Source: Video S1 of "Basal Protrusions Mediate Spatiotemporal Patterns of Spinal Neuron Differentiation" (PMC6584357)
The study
The authors label small numbers of cells in living, anaesthetised zebrafish embryos, film them as they become neurons, and ask how the behaviour of these cells relates to where and when neurons differentiate along the spinal cord.

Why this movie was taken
It is part of the basic description of single cells differentiating in the spinal cord; the central cell is the one to follow. No mutant or treatment is mentioned. Scattered cells carry membrane-GFP (shown in grey) after mRNA injection into one cell of the 16-64-cell embryo; unlabelled cells are invisible. Single panel, dorsal view, maximum projection of a confocal stack, with the basal surface of the neural tube to the top. Some unrelated cells may have been removed from the image. Imaging in the study covers about 18-42 h after fertilisation; the exact starting age here is not stated. The printed clock runs from 0 to 594 min, about 6 min per frame. Scale bar 10 µm.

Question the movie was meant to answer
How do the shape, position and attachments of a spinal cord cell change over time as it becomes a neuron?

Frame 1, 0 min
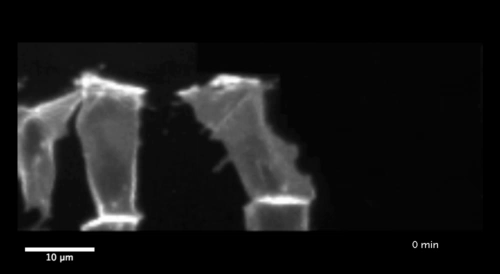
The embryonic spinal cord is a neuroepithelium whose progenitors normally stretch from an apical surface at the midline, where cadherin-based junctions join neighbours, to a basal surface against the basal lamina. A progenitor becoming a neuron must eventually give up this epithelial shape, release its apical attachment and grow an axon. In other work, Delta-Notch signalling between cells holds many progenitors back, so a cell's contacts may influence who differentiates and where. Membrane-GFP outlines whole cells here but does not report fate, and unlabelled neighbours fill the dark gaps.

At the start, the central cell still looks epithelial: its broad body slants from a wide basal end to a flat, strongly labelled apical face at the midline. The labelled membrane just across that face belongs to a cell in the other half of the cord, possibly a sister from a division across the midline. Short protrusions leave the central cell's side, and its basal end reaches sideways to a small point, although an oblique membrane line there could mean a second, overlapping cell. The neighbouring wedge-shaped cell also spans both surfaces. No axon is visible, so nothing yet shows that the central cell is committed to differentiate.

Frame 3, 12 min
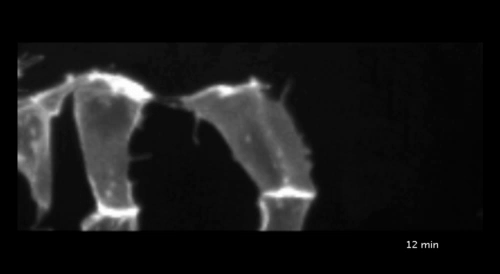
The central cell is exploring sideways along the basal surface while staying epithelial. By 6 min a thin process bridges the roughly 5 µm gap from its basal corner to the neighbouring wedge-shaped cell, thickening toward the central cell, which is probably its source. By 12 min the bridge is fainter and looks like fine strands, so any contact may be brief. A second fine protrusion reaches the other way from the basal end at 6 min, and a short one there points basally at 12 min. Spikes along the flanks also change within minutes, as expected of actin-driven filopodia.

The flat apical face stays attached at the midline, so this is not yet detachment or clear axon growth. In other tissues, filopodia can carry Delta to cells beyond immediate neighbours; these processes could do likewise, but membrane-GFP shows neither Delta nor signalling. The line inside the cell now runs lengthwise, leaving a fold or an overlapping second cell possible.

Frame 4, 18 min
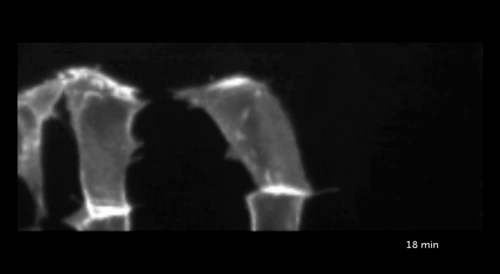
The central cell has lost its visible link to the wedge-shaped neighbour but keeps its epithelial attachments. The fine strands that crossed the gap at 12 min are gone, and its basal corner now ends in a short, spiky taper. This supports a brief contact at most, although a thread too faint to detect could remain. The filopodium on its opposite basal flank has also disappeared, consistent with actin protrusions that extend and retract within minutes.

A new thin process, several micrometres long, now runs sideways from the edge of the apical face. It could belong to this cell or to its partner across the midline, so exploration may not be purely basal. The apical face itself remains broad and strongly labelled, with no sign of detachment.

The lengthwise line inside the cell has broken into irregular patches, making a stable border with a second cell less likely; folds or internal membranes fit better. The neighbour is also changing its flank protrusions, so this activity is not special to the central cell.

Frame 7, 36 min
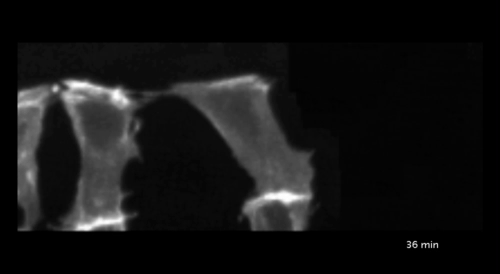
The central cell and its wedge-shaped neighbour have renewed their basal link, and this time both seem to build it. The central cell's basal corner draws out into a fine tip by 24 min. At 30 min the neighbour sends its own thin process toward it, and by 36 min delicate strands cross the gap. This modifies my earlier view that the central cell was the likely source. Repeated contact makes signalling between them plausible, but overlapping strands in a projection do not prove membranes touch.

The central cell also probes the other way: a short process leaves its opposite basal corner at 30 min and has largely withdrawn by 36 min. A broader, spiky bulge on that flank, nearer the midline, persists from 24 min. The sideways process at the apical edge is gone.

The apical face stays broad and attached, so the cell remains epithelial. Its lengthwise internal line has faded, further favouring a single cell, and a darker basal region is probably its nucleus.

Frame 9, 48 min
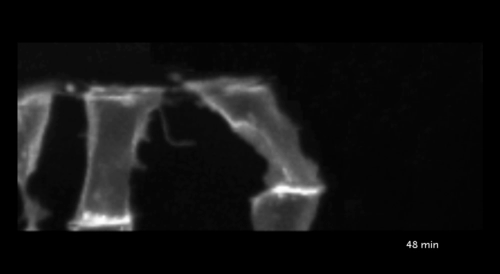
The wedge-shaped neighbour is now reaching toward the central cell more strongly. The strands between their basal ends persist at 42 min. By 48 min the neighbour's basal corner has broadened into the gap and narrowed it, leaving short, faint threads. A new, bent filopodium several micrometres long hangs from beneath that corner and turns toward the central cell without visibly touching it. It was absent 6 min earlier, so it probably grew by rapid actin assembly, although it could have moved into the imaged volume.

The central cell puts out fine spikes beneath its near basal corner and a short hooked process from the opposite one at 42 min; the hook is gone by 48 min. Its flank bulge has flattened and its mid-body looks slimmer, but the broad apical face remains attached, so it is still epithelial.

Internal patches at 42 min become a lengthwise line at 48 min. That weakens my single-cell reading: a fold or an overlapping cell both remain possible.

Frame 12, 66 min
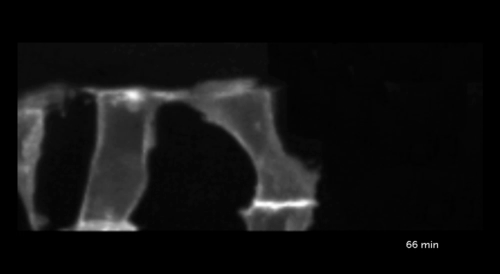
The basal link has become a continuous, thicker band: the neighbour's corner almost meets the central cell's at 54 min, and by 66 min a tapered arm joins both basal ends. It has now persisted far longer than the bent filopodium, which was gone by 54 min, so this could be a steadier basal arm rather than another brief probe. Overlap in projection still cannot prove contact or signalling, and the arm is too shared to call an axon.

The central cell is also reshaping along its length. Its internal line bows outward to merge with the near flank at 54 min, then straightens as the thin lobe beside it disappears by 66 min. A flap or fold of its own membrane fits this best, favouring one cell again. The opposite flank turns spiky at 60 min, then spreads as a ruffled bulge near the apical end, probably through actin-driven protrusion.

The apical face remains broad and attached. The small spike beside it arises from the partner across the midline.

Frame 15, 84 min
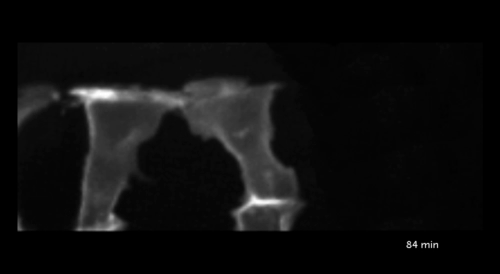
The central cell and its wedge-shaped neighbour are strengthening their basal link, which now looks like two broad basal ends meeting rather than one thin arm. The neighbour's corner spreads into a web by 84 min, while the central cell's facing flank turns ragged at 72-78 min and thickens beneath the junction. Both cells are probably pushing membrane sideways with actin, although projection could still hide a gap. Finer probes come and go: threads hang below the link only at 78 min, and a thin process leaves the neighbour's flank at 84 min.

On its opposite side, the central cell grows a short basal spike from 78 min, so its basal exploration points both ways. The spike is not an axon as far as it can be seen, but the image has been edited right beside it, so its true length is unknown.

The apical face remains attached but its bright band shrinks by about 30%, from roughly 10 to 7 µm, with the strongest signal shifted toward one end. This could be early apical narrowing, or a tilt of the face; detachment has not begun. The internal line has gone, again favouring a transient fold.

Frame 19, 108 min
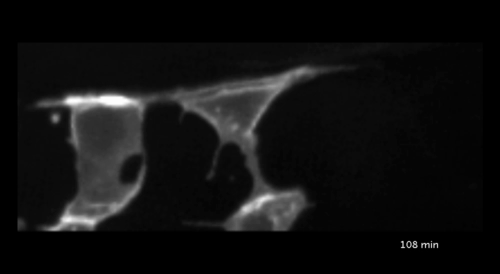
The central cell is giving up its columnar shape for a T-shape, the strongest sign yet that it may be becoming a neuron. It is still broad at 90 min and begins to taper at 96 min. By 102 min its body is a triangle against the basal surface, with a tapered arm of about 9 µm reaching away from the wedge-shaped neighbour, and a thin stalk runs to the midline. The change is so abrupt that a tissue shift may exaggerate it, and image editing beside the cell up to 90 min could have hidden an earlier arm, but the shape persists at 108 min. Cytoplasm probably moves basally as the arm grows; basal protrusions of zebrafish spinal neurons are reported to be microtubule-based (PMC7550624), so actin may drive only the tip. Whether the arm becomes an axon is open.

The stalk still flares onto the partner, so the cell has not detached; the weaker membrane signal there fits a shrinking contact, supporting early apical narrowing. A side filopodium hangs from the body toward the midline.

The basal link to the neighbour has thinned to a faint strand, so the broad junction at 84 min was not lasting. The neighbour stays columnar, but by 108 min a membrane arm loops around a gap in its flank, perhaps enclosing part of an unlabelled cell.

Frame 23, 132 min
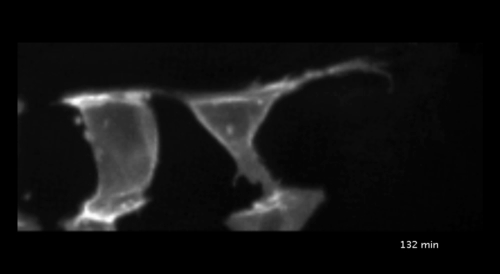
The central cell is consolidating its T-shape by lengthening the basal arm that points away from the wedge-shaped neighbour. The arm roughly doubles in length by 132 min and becomes thicker and spiky. From 120 min a fine filopodium curves from its tip back toward the midline, so the end is probably an actin-rich exploratory tip. The 126 min image repeats 120 min, so it cannot show a pause. The opposite basal corner still tapers into a thin strand reaching the neighbour, so the cell now has two opposed basal arms. Either could be a transient signalling protrusion or an early axon.

The apical stalk has thickened since 108 min, so cytoplasm is not simply draining basally. Its end no longer flares and meets the partner at a narrow tip, which supports apical narrowing without detachment. The side filopodium has shortened to a ragged hook.

The gap in the neighbour's flank closes by 114 min, leaving a curved line inside. A membrane flap or spreading sheet probably filled it, and the neighbour stays columnar.

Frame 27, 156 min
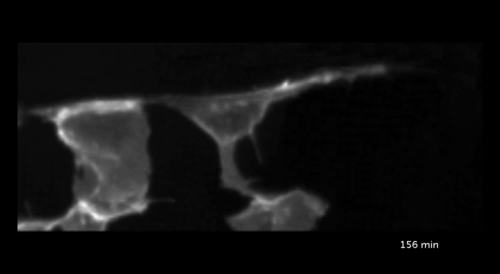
The central cell is searching with its long basal arm while gathering its cell body near the basal surface. By 144 min the arm's far end has thrown out a very long, thin filopodium toward the midline and a shorter side branch. The long one is gone by 150 min, replaced by a splayed tip with several fine threads, and by 156 min most of those have withdrawn. The shaft lengthens little meanwhile, so actin probing outpaces net growth. A growth-cone-like tip is plausible, but this rapid turnover also fits a transient signalling arm. The opposite arm still reaches the neighbour.

The stalk thins again from 144 min and forms a sharp neck by 156 min, so its thickening at 132 min was temporary. Its narrow end still meets the partner: the cell has not detached. A new filopodium hangs from its body beside the stalk.

The neighbour's far flank curves inward, then a thin membrane sheet spans the hollow by 156 min, repeating the earlier loop and supporting a spreading flap, perhaps over an unlabelled cell.

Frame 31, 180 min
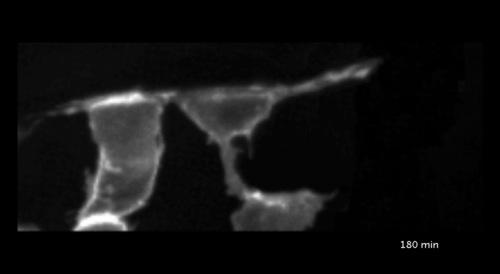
The central cell is holding its T-shape rather than advancing: both attachments persist while fine probes come and go around them. Its long basal arm does not gain length. A thin thread still leads from the tip at 168 min, but the tip is blunter by 174-180 min and the shaft looks like two strands, probably folded or bundled membrane. That is pause or slight retraction, so still no evidence for an axon, although image editing near the tip makes its exact end uncertain.

The stalk is thinnest at 168-174 min, yet its foot stays on the partner: apical narrowing without release. The filopodium beside it reaches almost to the midline at 162 min, is absent at 168 min, branches at 174 min and is a short hook by 180 min.

The neighbour loops membrane toward the central cell at 174 min, and their basal corners nearly meet by 180 min. It also extends a thin process the opposite way along the basal surface, perhaps beginning its own basal arm, though another cell could contribute.

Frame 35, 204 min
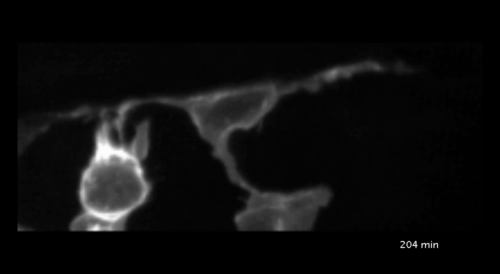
The wedge-shaped neighbour is entering division, which identifies it as a cycling progenitor while the central cell continues to change shape. It is still columnar at 192 min, but by 198 min it rounds up against the midline, and by 204 min it is nearly a sphere, leaving bright spikes and a leaf-shaped remnant toward the basal surface. This fits mitotic rounding, driven by cortical actomyosin and swelling pressure, with retraction fibres. Progenitor nuclei in other neuroepithelia also divide apically. Chromosomes are unlabelled and no cleavage is visible yet.

The neighbour's withdrawal unmasks the central cell's near arm as a long basal process, hooked toward those fibres at 204 min. The strand beyond also remains, so my idea that it was the neighbour's own arm is weakened; it may belong to the central cell.

The opposite arm regains length with a faint, fluctuating tip. Filopodia below the body at 192 min mostly withdraw by 198 min. The stalk is thin by 204 min, but still meets the partner: not detached.

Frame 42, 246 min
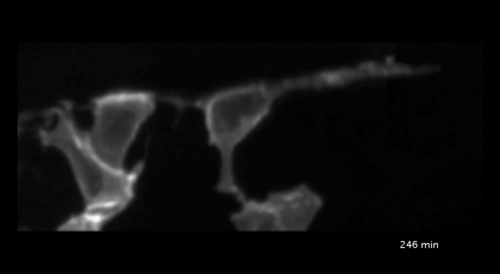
The wedge-shaped neighbour has divided, confirming it as a cycling progenitor. It stays round through 216 min, and by 222 min it is two overlapping rounded cells, so cytokinesis falls within about six minutes; bright partitions mark their border from 228 min. Both products then rebuild basal processes: one reaches the basal surface by 234 min and spreads a broad foot there by 246 min, while the other lengthens obliquely from the midline. They overlap in projection, so the apical inheritance and fate of each are uncertain.

The central cell is meanwhile losing its near basal arm, which thins from 228 min to a faint thread as the daughter's foot spreads nearby. Physical displacement or an intrinsic retraction programme could explain this. Its opposite arm persists and gains about 5 µm, reaching about 20 µm and biasing the cell toward one side without proving axon identity.

Its stalk is nearing a critical point. At 240 min the foot still merges with the partner, but by 246 min it flares short of it, joined by only a thin, beaded strand. This could be the start of apical release or tethered retraction; detachment is not complete. Long filopodia beside the stalk at 240 min are gone by 246 min.

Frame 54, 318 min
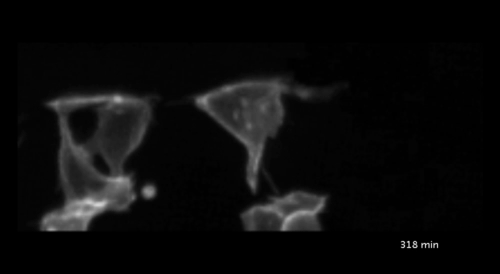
The central cell now appears to release its apical attachment and then withdraw its basal arms, moving from epithelial cell toward neuron. The thin link at 246 min was not final: the stalk rejoins the partner through 282 min, hangs on by a fine thread to 300 min, and shows a clear gap by 306 min. At 318 min only a fine filopodium spans that gap, although a foot too faint to detect could remain. Weakened junctions plus actomyosin contraction could drive the release.

The long basal arm outlasts that separation. It holds at about 20 µm, fades, then drops from about 19 to 7 µm between 312 and 318 min. Every labelled cell changes shape in the same six minutes, so a shift of tissue or imaged depth may exaggerate the speed, but the arm stays short at the end of the interval. This argues against an early axon and favours a transient, possibly signalling, protrusion. The opposite arm regained broad overlap with the daughter's foot at 282-306 min, then shrank to a point. Puncta appearing inside the broadening body could be endocytosed membrane.

The neighbour's daughters remain columnar, one narrowing apically by 318 min. A bright sphere held at their apical end from 264 min is released, perhaps a midbody remnant or shed membrane.

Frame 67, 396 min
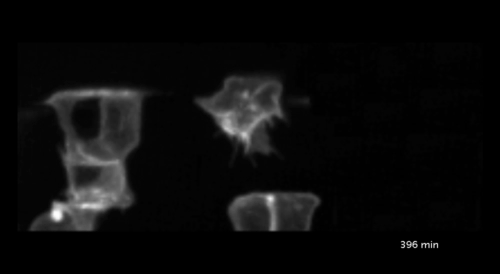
The central cell has completed its change from epithelial column to compact cell with no visible attachment to the midline. Its stalk still hangs near the midline at 330 min, with a bright tip and beads along it, then shortens fastest by 342 min and is absorbed into the body by about 372 min. Actomyosin contraction and membrane uptake probably drive this. In chick spinal cord, newborn neurons shed their apical tip as they detach (PMC5653239); here I see no remnant, though a tiny one could be missed. The long basal arm is about 7 µm at 324-336 min and essentially gone by 348 min, supporting a transient protrusion rather than an axon. The opposite arm, a beaded thread to the neighbour's daughters at 324 min, is gone by about 360 min.

The compact cell now probes its surroundings: branching filopodia at 360 min give way to many short ones, and by 396 min a thin sheet spreads toward the midline. This could precede axon outgrowth, but no axon is visible.

Across the midline, a progenitor rounds up by 360-372 min and is two cells by 378 min, with a sharp partition between them at 396 min, so it probably divided. If it is the central cell's sister, their fates differ. The neighbour's daughters stay columnar, with a shared broad basal foot.

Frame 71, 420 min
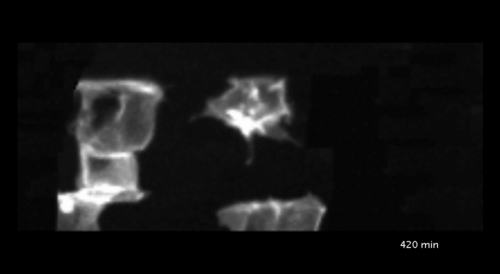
The compact central cell is searching its surroundings without yet committing to an axon. The sheet seen at 396 min is fringed with filopodia by 402 min and largely lost at 408 min, when two longer filopodia replace it; one stretches most of the way to the midline. A sheet and a long filopodium return at 414 min, but by 420 min only a shorter midline-directed thread, a side flap and a spike toward the neighbour's daughters remain. This turnover fits actin-driven probing. Its repeated midline bias could precede axon outgrowth, but no process has been stabilised. The brighter membrane at 420 min affects all cells, so it is not evidence of local accumulation.

The neighbour's daughters remain columnar but also probe: a faint thread enters the gap toward the central cell at 408 min, and a long filopodium hangs from their basal corner only at 414 min. Across the midline, the pair's sharp partition bows at 408 min, then blurs, probably as the newly divided cells tilt and overlap rather than fuse.

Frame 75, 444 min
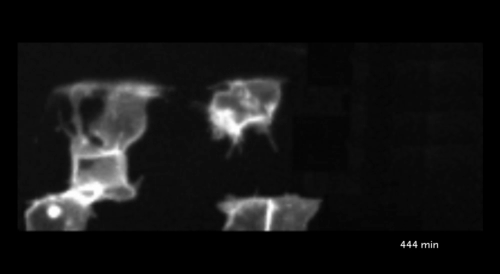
The compact central cell is now polarising its probing toward the midline, though it has not stabilised an axon. At 426 min its basal side rounds up while two clusters of long processes extend from the corners of its midline-facing side. Both shorten by 432-438 min, and shorter filopodia occupy the same two corners at 444 min. The tips turn over within minutes, but the sites and the dense membrane between them persist, so a local actin-rich domain probably biases protrusion there. One site could later be selected for an axon.

The neighbour's daughters are easier to separate again. Beside the gap near their basal foot, a smaller gap near the square apical part, which had closed by about 396 min, reopens from 432 min, and by 444 min a slender basal strand stands apart from the broader body. Unlabelled cells may fill these gaps, or overlapping membrane may open and close over them. A thin basal process reaches toward the central cell at 426 min and then largely withdraws.

Across the midline, the pair's partition is sharp again from 432 min, further evidence that these cells did not fuse.

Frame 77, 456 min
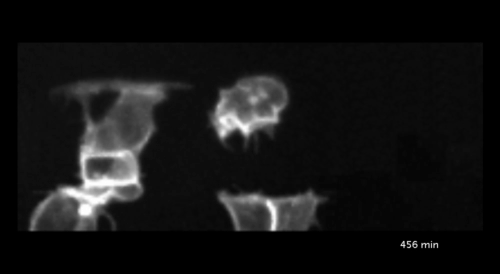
The central cell keeps its protrusive activity on the midline-facing side but has still not stabilised an axon. At 450 min a bundle of fine processes reaches well toward the midline, while the opposite corner forms a thicker, strongly labelled spike. By 456 min both have shortened, leaving small filopodia along a scalloped edge. Because these now also occupy the middle, the two-corner pattern weakens; a broader active domain, probably actin-rich, fits better. The basal side becomes smoothly domed, so the cell looks polarised even without a lasting process. Internal puncta remain, consistent with an endosomal pool.

Among the neighbour's daughters, the small gap near the square apical part shrinks and closes by 456 min, leaving a triangular basal gap. Spreading membrane or shifting overlap could explain this, so their separation was not lasting. Their basal foot also extends a thin tip toward the central cell.

Across the midline from these daughters, a bright sphere moves toward its cell's apical side, perhaps a transported vesicle or engulfed debris.

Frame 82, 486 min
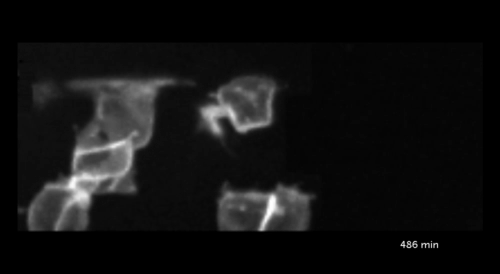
The central cell has probably begun to form its axon: scattered probing is narrowing to one site. At 462 min bright, dense processes gather at its corner facing the neighbour's daughters and along the adjoining midline-facing side, while the opposite corner keeps only a thin filopodium. That side flares again briefly at 468 min, then is smooth by 474 min, as the favoured cluster moves outward. By 480 min it is a club-shaped, spiky tip on a short neck, although a second spike still leaves the midline-facing side; by 486 min that spike is gone and the tip hooks toward the midline with a fine filopodium leading. A growth cone is likely, with actin at its edge and microtubules perhaps stabilising the neck. Unlike the earlier basal arms, it arises after apical release, and competing probes become smaller and briefer as it grows. Its persistence is still untested.

The neighbour's daughters stay columnar, and their basal gap closes. Across the midline from them, the bright sphere drifts away from the apical side and disappears by 480 min, so my suggestion of apical transport does not hold.

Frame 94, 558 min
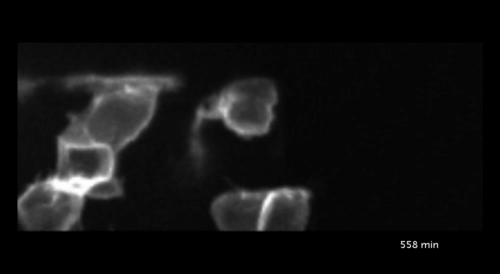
The central cell is now extending what is very probably its axon. The favoured process has passed the persistence test, lasting another 72 min, while competing probes from the midline-facing side stay short and brief: one spike at 492 min, two at 504 min, then only small fringes. Its dense, spiky tip is still close to the body at 498 min. From 510 to 534 min it becomes a club on a thin neck, bent toward the midline, and at 546 min the tip splays like a growth cone. By 558 min a slender shaft, reaching about 9 µm past the bend and roughly twice its earlier reach, trails toward the midline. The bend stays near the body while the tip advances, as expected of growth at the tip, with microtubules probably stabilising the shaft behind it. The faint end may be leaving the imaged depth, hiding its true length.

The cell body rounds and smooths, and its internal puncta fade by 558 min, perhaps because that membrane is recycled into the growing process.

In the neighbour's daughters, the basal one gathers into an oval body beneath its broad basal foot, while the apical one stays square against the midline. Both look epithelial, though basal gathering alone cannot show differentiation.

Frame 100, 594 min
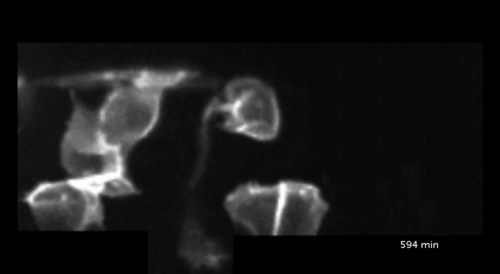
The central cell has now extended an axon past the level of the midline into the other half of the cord, tipped by a growth cone. Its reach past the bend more than doubles, from about 9 to 22 µm. The faint tip comes level with the midline at 564-570 min, lies clearly beyond it by 576 min, and splays into a fan with small spikes by 588-594 min. The near bend stays put, supporting tip growth. A commissural path is likely; the axon probably dips ventrally and crosses near the floor plate, though a dorsal projection hides depth.

Brief spikes reappear on the body's midline-facing side at 564-576 and 588 min, so a stabilised axon does not abolish probing elsewhere. Bright internal folds near the axon base by 594 min may reflect membrane remodelling.

The basal daughter keeps a broad foot along the basal surface, without net spreading, and sends a thin process toward the central cell at 582 min. Its oval body beneath that foot recalls the central cell's earlier T-shape, so it could be approaching differentiation, but its apical side overlaps the square daughter and its attachment there cannot be judged. The other daughter extends a tapered basal process.

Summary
Spinal cord progenitors span from apical junctions at the midline to the basal surface; a differentiating cell must dismantle that shape before wiring up. The central cell begins as an attached column (0 min), probing sideways and repeatedly linking with its neighbour's basal end (6-84 min) while its apical band narrows from about 10 to 7 µm (66-84 min). Around 102 min it becomes T-shaped: its body gathers basally, a thin stalk stays at the midline, and long basal arms point in opposite directions, with fast-changing, probably actin-driven tips (102-300 min). The longer arm reaches about 20 µm. The neighbour rounds up and divides (198-222 min), so it was a cycling progenitor. The central cell's stalk separates from the midline by about 306-318 min, then is absorbed by about 372 min; the long basal arm shortens sharply at 312-318 min and is essentially gone by 348 min. The compact cell probes mainly toward the midline (360-456 min) until one site dominates (462-486 min), though small probes elsewhere continue. That process becomes an axon with a growth cone, clearly past the midline's level by 576 min.

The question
The movie answers this clearly for shape and position, and partly for attachments. One cell passes from column (0-84 min) to T-shape with two basal arms (102-300 min), then to a compact body near the basal surface (360-456 min) and an axon-bearing cell (486-594 min). Its apical contact narrows before it separates, and the basal arms are lost before the axon appears, so they are not its axon. Membrane-GFP shows neither junctions nor the basal lamina, so exact detachment times, the loss of basal adhesion and the cause of each step stay unproven. The T-shape and the arm's collapse each appear within about six minutes, when the whole field also changes, so their speed is uncertain; image editing beside the cell up to 90 min could hide an earlier arm. Neuronal identity rests on the axon, and this is one cell.

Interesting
1. The basal arms are long-lived yet temporary, and one reaches a cycling progenitor. Such arms in zebrafish spinal neurons are reported to be microtubule-based and enriched in DeltaD, with Notch reporter activity raised in cells within their reach (PMC7550624). The arms here are certain; signalling by this cell is a guess, and the neighbour divides while in their reach. Ablate single arms by laser and see whether the cells they touched lose Notch activity and differentiate sooner.

2. The neighbour's basal daughter gathers an oval body beneath a broad basal foot by about 504-558 min, after the central cell's arms have gone. It may be released from inhibition and starting the same programme. Confidence is low: the foot was already broad while the arms were present, its apical side is hidden by overlap, and the movie ends. Film longer with a neuronal reporter, with and without arm ablation.

3. The axon arises only after many failed probes, from the corner of the cell where probing had concentrated on the midline-facing side. A local guidance cue or internal polarity could choose the site. Confidence is moderate for the bias, low for the cause. Image actin, microtubules and the centrosome, and disturb netrin-DCC signalling.

